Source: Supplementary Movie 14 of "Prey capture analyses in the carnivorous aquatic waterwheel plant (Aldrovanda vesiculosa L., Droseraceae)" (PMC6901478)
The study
The authors film encounters between snap-traps of an Australian ecotype of the aquatic carnivorous plant Aldrovanda vesiculosa and live water fleas (Daphnia longicephala), and analyse how trap and animal move. A trap has two lobes joined by a midrib, with trigger hairs on the inner surface.

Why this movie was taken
It is one of 14 recorded encounters. A single open trap, cut from the seventh leaf whorl, is fixed by its stalk in modelling clay in a small water-filled cuvette at 24 °C; water fleas (here 6 days old, about 5 per ml) are added. This trap had many filamentous algae on its surface. Single-panel greyscale high-speed recording through a horizontal stereomicroscope, without fluorescent markers. Recorded at 1,000 frames per second, played at 20; whether the file keeps every recorded frame is not stated. No printed clock. Scale bar 1 mm.

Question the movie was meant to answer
How do the animal and the trap lobes move during an encounter, and what becomes of the animal?

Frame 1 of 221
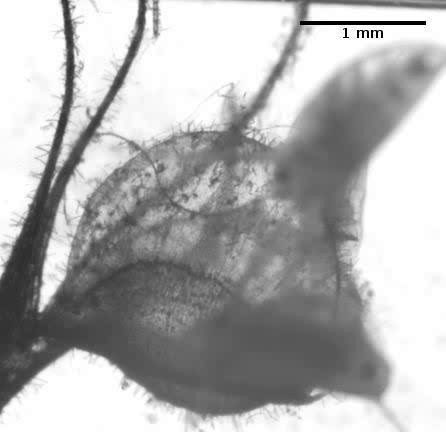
The system is an underwater snap-trap meeting live prey. Two thin lobes join along a midrib, and the stalk holds the trap beside its stiff bristles. Trigger hairs on the inner lobe surfaces sense touch. In other work on Aldrovanda, bending a hair sets off an action potential; motor cells near the midrib then lose turgor, and with release of stored elastic stress the midrib bends. That small bend is amplified into rapid lobe closure, within roughly 20 to 100 ms, without the lobe buckling known from the Venus flytrap. The recording asks whether the animal's movement fires this mechanism, and whether the lobes outrun its escape.

The trap appears open and not yet triggered, its broad, translucent far lobe standing well away from the midrib region, although one frame cannot exclude the first milliseconds of closure. A water flea lies across the distal rim of that lobe, blurred because it is probably nearer the lens, so contact with the inner surface is unproven. A second blurred body across the lower trap, with an eye-like spot and a thin spine-like projection, may be another flea. The dark forked process near the rim could be a swimming antenna. Filamentous algae fringe the trap and might offer prey a grazing surface.

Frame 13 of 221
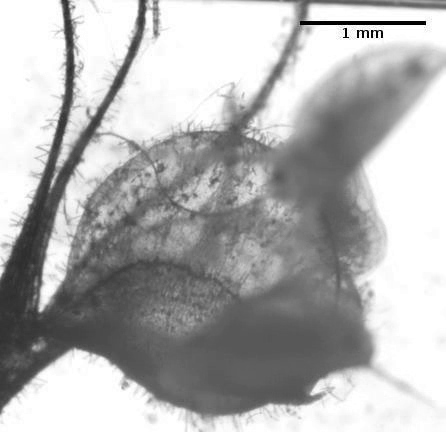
The water flea low on the trap is swimming or struggling while most of the trap holds still, so closure is not yet evident. The flea's spine-bearing end rises about 0.25 mm, away from the trap's lower edge, where the midrib probably runs, and only slightly toward the stalk, and the spine swings to a shallower angle. This steady displacement over 12 frames (about 12 ms if no frames were dropped) fits part of a stroke of the muscle-driven second antennae; the blurred diagonal bands crossing the lobe fade meanwhile and may be those limbs or their setae.

At the distal margin, a speckled, clear-edged bulge pushes outward by about 0.15 mm. It could be a flexible lobe rim pushed by the animal, early local lobe movement, or part of another flea. The rest of the outline barely changes, which argues against a whole-trap snap.

The long dark process earlier called a possible antenna stays fixed, so it is more likely a trigger hair or alga, and the "eye" beside the long, probably caudal spine is now doubtful.

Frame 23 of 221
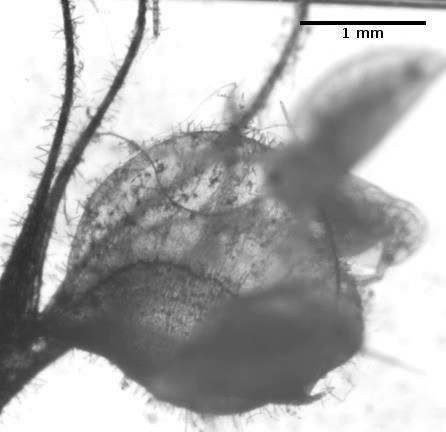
A water flea is swinging its front end outward past the trap's distal margin, while the trap itself stays open and at rest. The bulge there gains a double, carapace-like contour, then a dark spot, probably the compound eye, and a jointed limb, probably a swimming antenna, reaching back toward the trap. This rules out my earlier alternatives of a pushed lobe rim or early lobe movement.

The head end travels about 0.3 mm in 10 frames (about 10 ms if none were dropped). A thin straight process on the far side of the blurred flea swings the opposite way; if it is this animal's tail spine, the body is pivoting about its middle, as an antennal stroke could produce. Whether it lies between the lobes remains unclear.

The spine-bearing flea lower down keeps drifting inward and upward, more slowly. Midrib, lobe outline and the long dark filament hold their positions, so neither animal has visibly triggered closure, though a sub-threshold touch would not show.

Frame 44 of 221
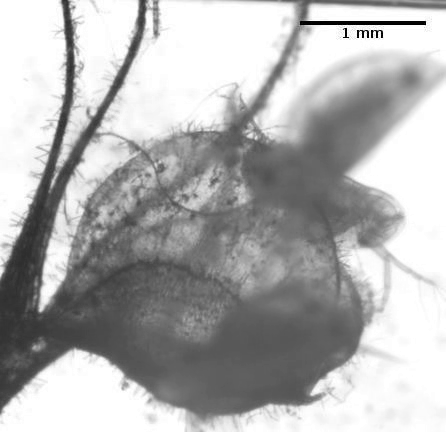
The water flea at the distal rim is resetting its swimming limb, and its body slides back toward the trap. The jointed limb beside the eye swings from pointing backward to pointing forward, opening into two branches with fine setae. This confirms a second antenna, though the branches could be its two rami or a left and right pair. The head edges outward until about frame 30, then retreats about 0.25 mm by frame 44. That order fits the end of a power stroke followed by a recovery stroke, whose drag would push the animal backward; turning out of the image plane may add to the apparent retreat.

The lower flea's spine draws inward while its stalk-side edge moves away from the stalk, so it is probably rotating rather than simply drifting.

Lobes and midrib hold their shape. One antennal branch overlaps the algae-fringed margin, but trigger hairs sit on the inner surface, so contact there would probably not fire the trap.

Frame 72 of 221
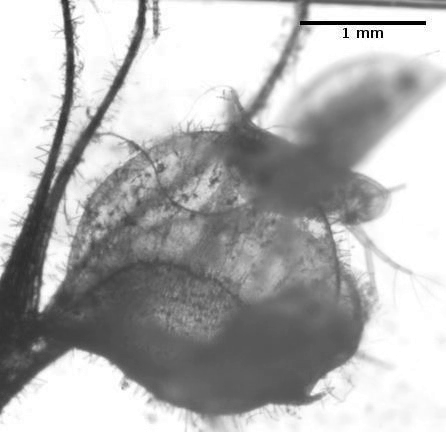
The water flea at the distal rim finishes its backward slide and then pauses with a swimming antenna held open, as if ready for another stroke. Its head draws back and tilts upward by about 0.2 mm, nearly all within the first 10 frames, then almost stops. Such quick braking fits drag overcoming inertia in so small a swimmer, though the animal may also be resting against the trap.

A slender process emerges in front of the head from frame 49, probably the opposite antenna coming into view as the body rolls. If so, the two branches seen earlier are rami of one antenna. Meanwhile a tapered dark edge, perhaps the same animal's rear, rises near the upper rim, supporting rotation.

The lower flea's spine shifts only slightly. Midrib and lobe outline hold steady for 28 frames (about 28 ms if none were dropped), long enough for the fastest reported closures, so nothing has yet visibly fired the trap.

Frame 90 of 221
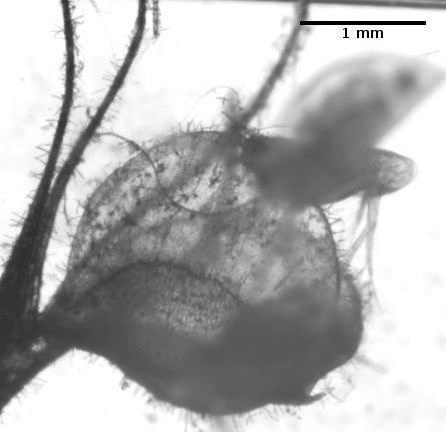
The water flea at the distal rim fires a new swimming stroke, driving itself head first away from the trap. The pause lasts until about frame 78. Then the antenna held forward sweeps down and back toward the lobe margin, and the head accelerates outward and upward by about 0.3 mm. Roughly 0.1 mm of that falls in the last three frames, so muscle thrust is probably still building.

The slender process in front of the head disappears by frame 81, and an extra branch shows beneath the head by frame 90. This fits both second antennae beating back together, although body roll could also hide the process. The tapered dark edge withdraws from the upper rim as the head advances, supporting the idea that it is this animal's rear.

The blurred flea stays nearly still, so it is a separate animal. The dark spot beside its tapered outer end probably marks its rear rather than its eye, because Daphnia in another recording of this study carry such a spot at the base of the tail spine; its head then lies over the trap. Lobes and midrib keep their shape: the trap has not visibly responded, and the distal flea's way outward remains open.

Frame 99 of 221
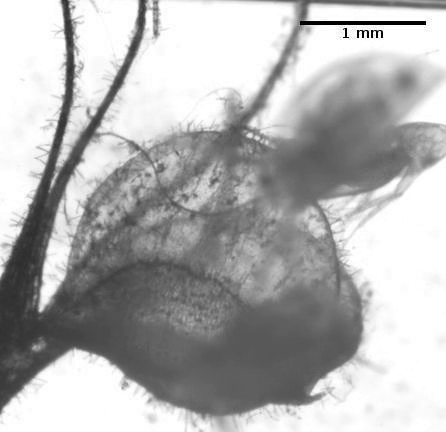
The distal water flea is at full thrust, and its power stroke carries its body outward across the trap rim. The antenna sweeps from hanging below the head to trailing along the belly, while its base moves outward and upward by about 0.45 mm in nine frames, roughly 50 mm/s if none were dropped. The head's advance quickens through the interval, so the muscles are still overcoming drag and the animal is not yet coasting.

The two branches now clearly fork from one stalk, confirming that they are rami of a single antenna. A fainter limb sweeps back in step behind them, strengthening the case that both second antennae beat together. The rear clears the upper rim, exposing the margin it had covered.

The rami sweep past the algae-fringed margin, yet lobes and midrib hold still. Probably no trigger hair was bent enough, though this view cannot show contact on the inner surface. The lower flea and the blurred one barely move.

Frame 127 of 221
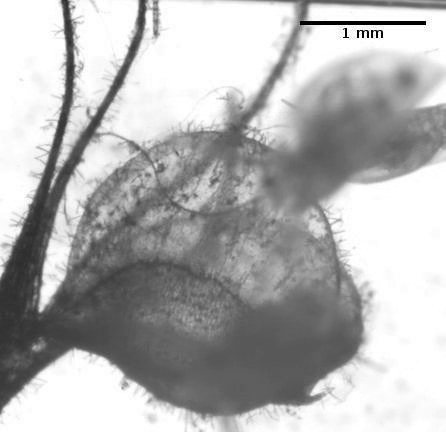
The distal water flea finishes its power stroke and glides clear of the trap, slowing as drag takes over from muscle thrust. The antennal rami press back along the belly by frame 108, while their base advances about 0.2 mm, roughly half the earlier speed. By frame 113 they are gone from beneath the body. The body's small advance cannot account for that, so the antenna has probably swung forward out of view in recovery.

By frame 110, just before the rami vanish, a thin straight process shows behind the animal. From frame 113 to 127 it moves outward and upward in step with the belly edge, by about 0.15 mm (near 12 mm/s if none were dropped). It is probably the tail spine, exposed by body rotation, which supports the earlier pivoting idea.

Lobes and midrib still hold their shape. The flea is leaving without visibly firing the trap, possibly because it never bent a trigger hair enough. The blurred flea still overlaps the rim, nearly motionless.

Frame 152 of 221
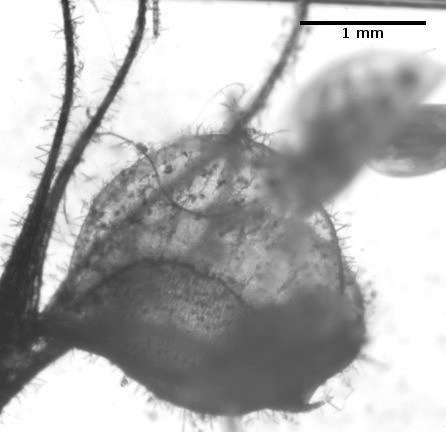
The trap has begun to respond: its two lobes are drawing together, probably the opening phase of closure. Everything holds still through about frame 133; from frame 134 the whole trap starts to move at once, gathering speed for about 15 frames. By frame 152 the far lobe's surface specks have slid about 0.04 mm distally and its upper margin about 0.07 mm, while the near lobe's face and rim rise about 0.02 mm. The pointed distal projection, probably the free tip of the midrib, swings about 0.06 mm the other way, out of the gape. Stalk and bristles stay still, so the specimen is not drifting. Lobes approaching from both sides while the midrib's tip bends back is what midrib bending should produce, probably from turgor loss in its motor cells, which nothing here reports directly. A trigger hair was probably bent earlier, but by which animal remains hidden.

The distal flea still moves outward by about 0.15 mm, levelling as it goes, while its presumed tail spine passes from view behind the blurred flea. It has left the lobe before the trap could shut on it.

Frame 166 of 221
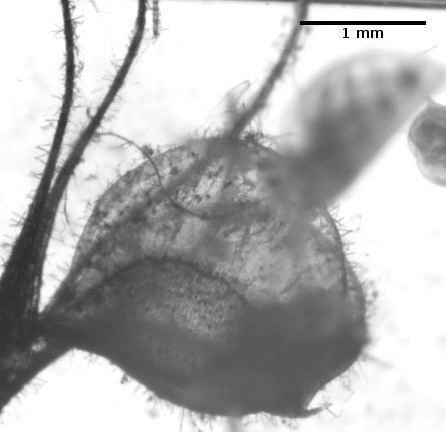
The trap keeps closing slowly, with its lobes still wide apart, so this is not a snap. The far lobe's specks slide a further 0.04 mm distally in 14 frames, near 3 mm/s if none were dropped, no faster than at the end of the last interval. The near lobe's face rises slightly as the midrib's tip swings another 0.05 mm out of the gape. A rigid tilt about the fixed stalk would carry both the same way, so the trap is deforming, and midrib bending is the better reading. The projected gape over its middle is now roughly an eighth narrower than at rest.

The distal flea is swimming out of reach, its rounded, double-contoured rear emerging from behind the blurred flea with the base of a tail spine at its corner. That confirms it is leaving head first. It gains speed after about frame 161, probably on another antennal stroke, although the limbs are out of view and body rotation could add to it. The blurred flea stays almost still. It overlaps the rim, but it could lie in front of the trap rather than between the lobes.

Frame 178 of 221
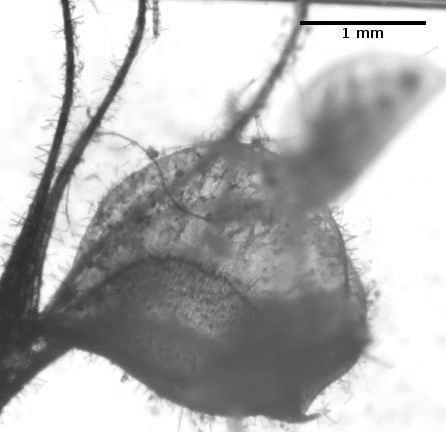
The water flea at the distal rim completes its escape, leaving the field by about frame 176. Its rear edge covers roughly 0.3 mm in ten frames, but its speed falls from about 37 to 21 mm/s if none were dropped, so the push has probably ended and drag is braking a glide.

The trap, far slower, keeps closing at the same even pace. The far lobe's specks move about 0.04 mm distally and begin to sink, the midrib's tip swings about as far out of the gape, and the near lobe's face rises about 0.01 mm. The lobes therefore approach from both sides, as midrib bending would produce and tilting about the stalk would not. Movement persisting about 45 ms without rebound also argues against a brief water pulse from the departing flea. Why the trap does not accelerate is not shown.

The blurred flea barely turns. No animal is visibly enclosed, and the gape remains wide.

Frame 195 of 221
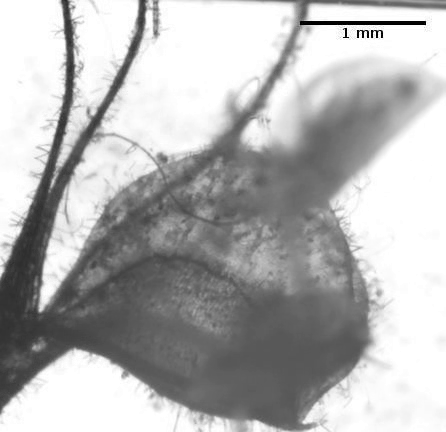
The trap keeps closing without speeding up, its far lobe sliding distally and downward across the near lobe. The far lobe's specks move about 0.05 mm in 17 frames (near 3 mm/s if none were dropped), past a bristle that stays still behind it. The near lobe's face rises about 0.02 mm while the midrib's tip swings further away from the gape. That opposite movement is deformation, which strengthens midrib bending, probably from motor-cell turgor loss, but the even creep still lacks the acceleration of a snap. The projected gape is now about a quarter narrower than at rest.

The blurred flea is no longer still. Its head end, marked by a dark spot over the trap, shifts about 0.09 mm toward the stalk while its spine-bearing rear sinks about 0.06 mm, so the body pivots toward the trap. The dark bands along its body, perhaps limbs inside the carapace, fade, suggesting it also rolls. Its head moves against the far lobe's slide, so the lobe is not carrying it; it is probably swimming in the foreground.

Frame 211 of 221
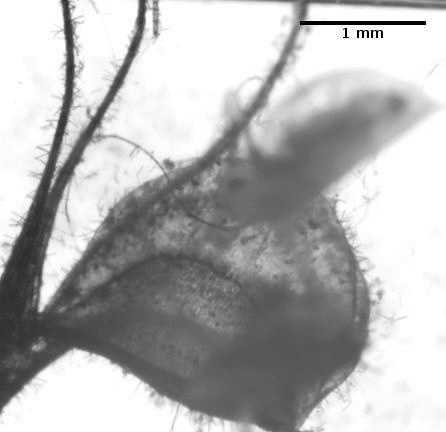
The blurred water flea swims head first across the trap, while the far lobe keeps creeping. Its head end moves about 0.2 mm toward the stalk in 16 frames; its rear follows by about 0.14 mm, inward and down, so the body axis flattens. Its middle speeds up from about 7 to 13 mm/s if no frames were dropped. A tapered dark process emerges beside the bristle, close to the head end, and is probably a second antenna beginning a power stroke. The outer dark spot and tapered tip trail behind, as a rear with its tail spine should.

The far lobe's specks move only about 0.05 mm, distally and down, without speeding up. The flea moves faster and largely the opposite way, so the two motions are independent. The near lobe's face rises a further 0.02 mm while the midrib's tip nears the lower edge of view, so slow closure by midrib bending still fits. The lobes remain apart, and no snap or capture is visible.

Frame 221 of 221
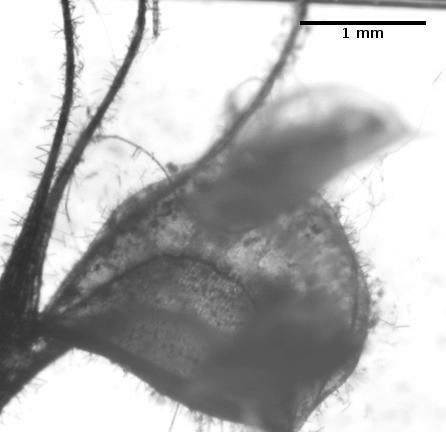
The blurred water flea is driving itself head first over the trap, which still has not snapped. Its head end advances about 0.24 mm toward the stalk in ten frames and its rear about as far, inward and down. The body's middle speeds up from about 19 to 27 mm/s if none were dropped, and its axis keeps flattening. The process beside the bristle sweeps back and folds against the body as this happens, which fits the power stroke of a second antenna. The tapered trailing tip runs out into a thin line, probably the tail spine.

As the body slides inward, it hides the long filament and the far lobe's specks, so it lies on the viewer's side of that lobe; whether it is between the lobes or in front of both remains unknown.

The far lobe creeps on by about 0.03 mm, distally and down, and the near lobe's face rises. The projected gape over its middle is now about a third narrower than at rest, after some 87 ms of movement. This is partial closure, probably by midrib bending, and much slower than the rapid closure described elsewhere. The recording ends with one flea escaped, no capture shown, and the lower flea's fate hidden.

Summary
An *Aldrovanda* trap turns touch into closure. In other work, water leaves turgid cells along the midrib, stored elastic energy is released, and the bending midrib draws the lobes together in 20–100 ms [PMC9330566]. Here (times assume one frame is 1 ms), the trap holds still for about 133 ms while three water fleas overlap it. One swings its head past the distal rim (13–30 ms), slides back as its antenna recovers (30–54 ms), pauses, then strokes from 78 ms. It peaks near 50 mm/s, glides, and leaves view by 176 ms.

From about 134 ms the whole trap starts to move. The far lobe slides distally and sinks, the near lobe rises about 0.1 mm, and the pointed free tip of the midrib swings out of the gape by at least 0.25 mm. The projected gape narrows by about a third by 221 ms. Lobes approaching from both sides while the midrib tip bends back cannot be rigid tilt; partial closure by midrib bending is the better reading, though turgor loss is inferred. The blurred flea finally swims head first over the trap, which remains open.

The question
The movie answers this partly. It shows the animal's movement well: push-off, backward reset, pause, power stroke and departure (frames 23–127), with exit from view by frame 176. That flea clearly got away, in keeping with the authors' listing of Movie 14 as an unsuccessful capture, but whether it had been between the lobes is not shown. The trap rests until about frame 133, then closes steadily, its lobe specks moving at only 2–3 mm/s, without snapping or finishing. In the study's Movie 1, a successful capture, the midrib tip swings the same way but the lobes come together in about 30 ms. Trigger-hair contact is never visible. The blurred flea and the lower one, which probably lies in front of the near lobe, have unknown fates; no capture is seen.

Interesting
1. The trap starts moving about 35–45 ms after the departing flea's antenna sweeps the margin (frames 90–99). This could be signalling and motor-cell delay, or another flea's touch. Confidence is low. Bending one hair with a fine probe while recording voltage and lobe motion would test it.

2. The trap's slow, even closure could mean a weak stimulus, low turgor, or drag and obstruction from the algae or an animal. Confidence is high that closure is slow compared with Movie 1, low on cause. Trigger clean and algae-covered traps of one whorl identically without prey, tracking both lobes and the midrib tip in two views.

3. The departing flea loses ground during antennal recovery and brakes quickly. At my estimated Reynolds number of 50–100, viscous drag should still matter, so escape may depend on stroke phase when the lobes move. Confidence is moderate for the stroke cycle, low for its effect on escape. Trigger traps at set stroke phases and compare escape rates.

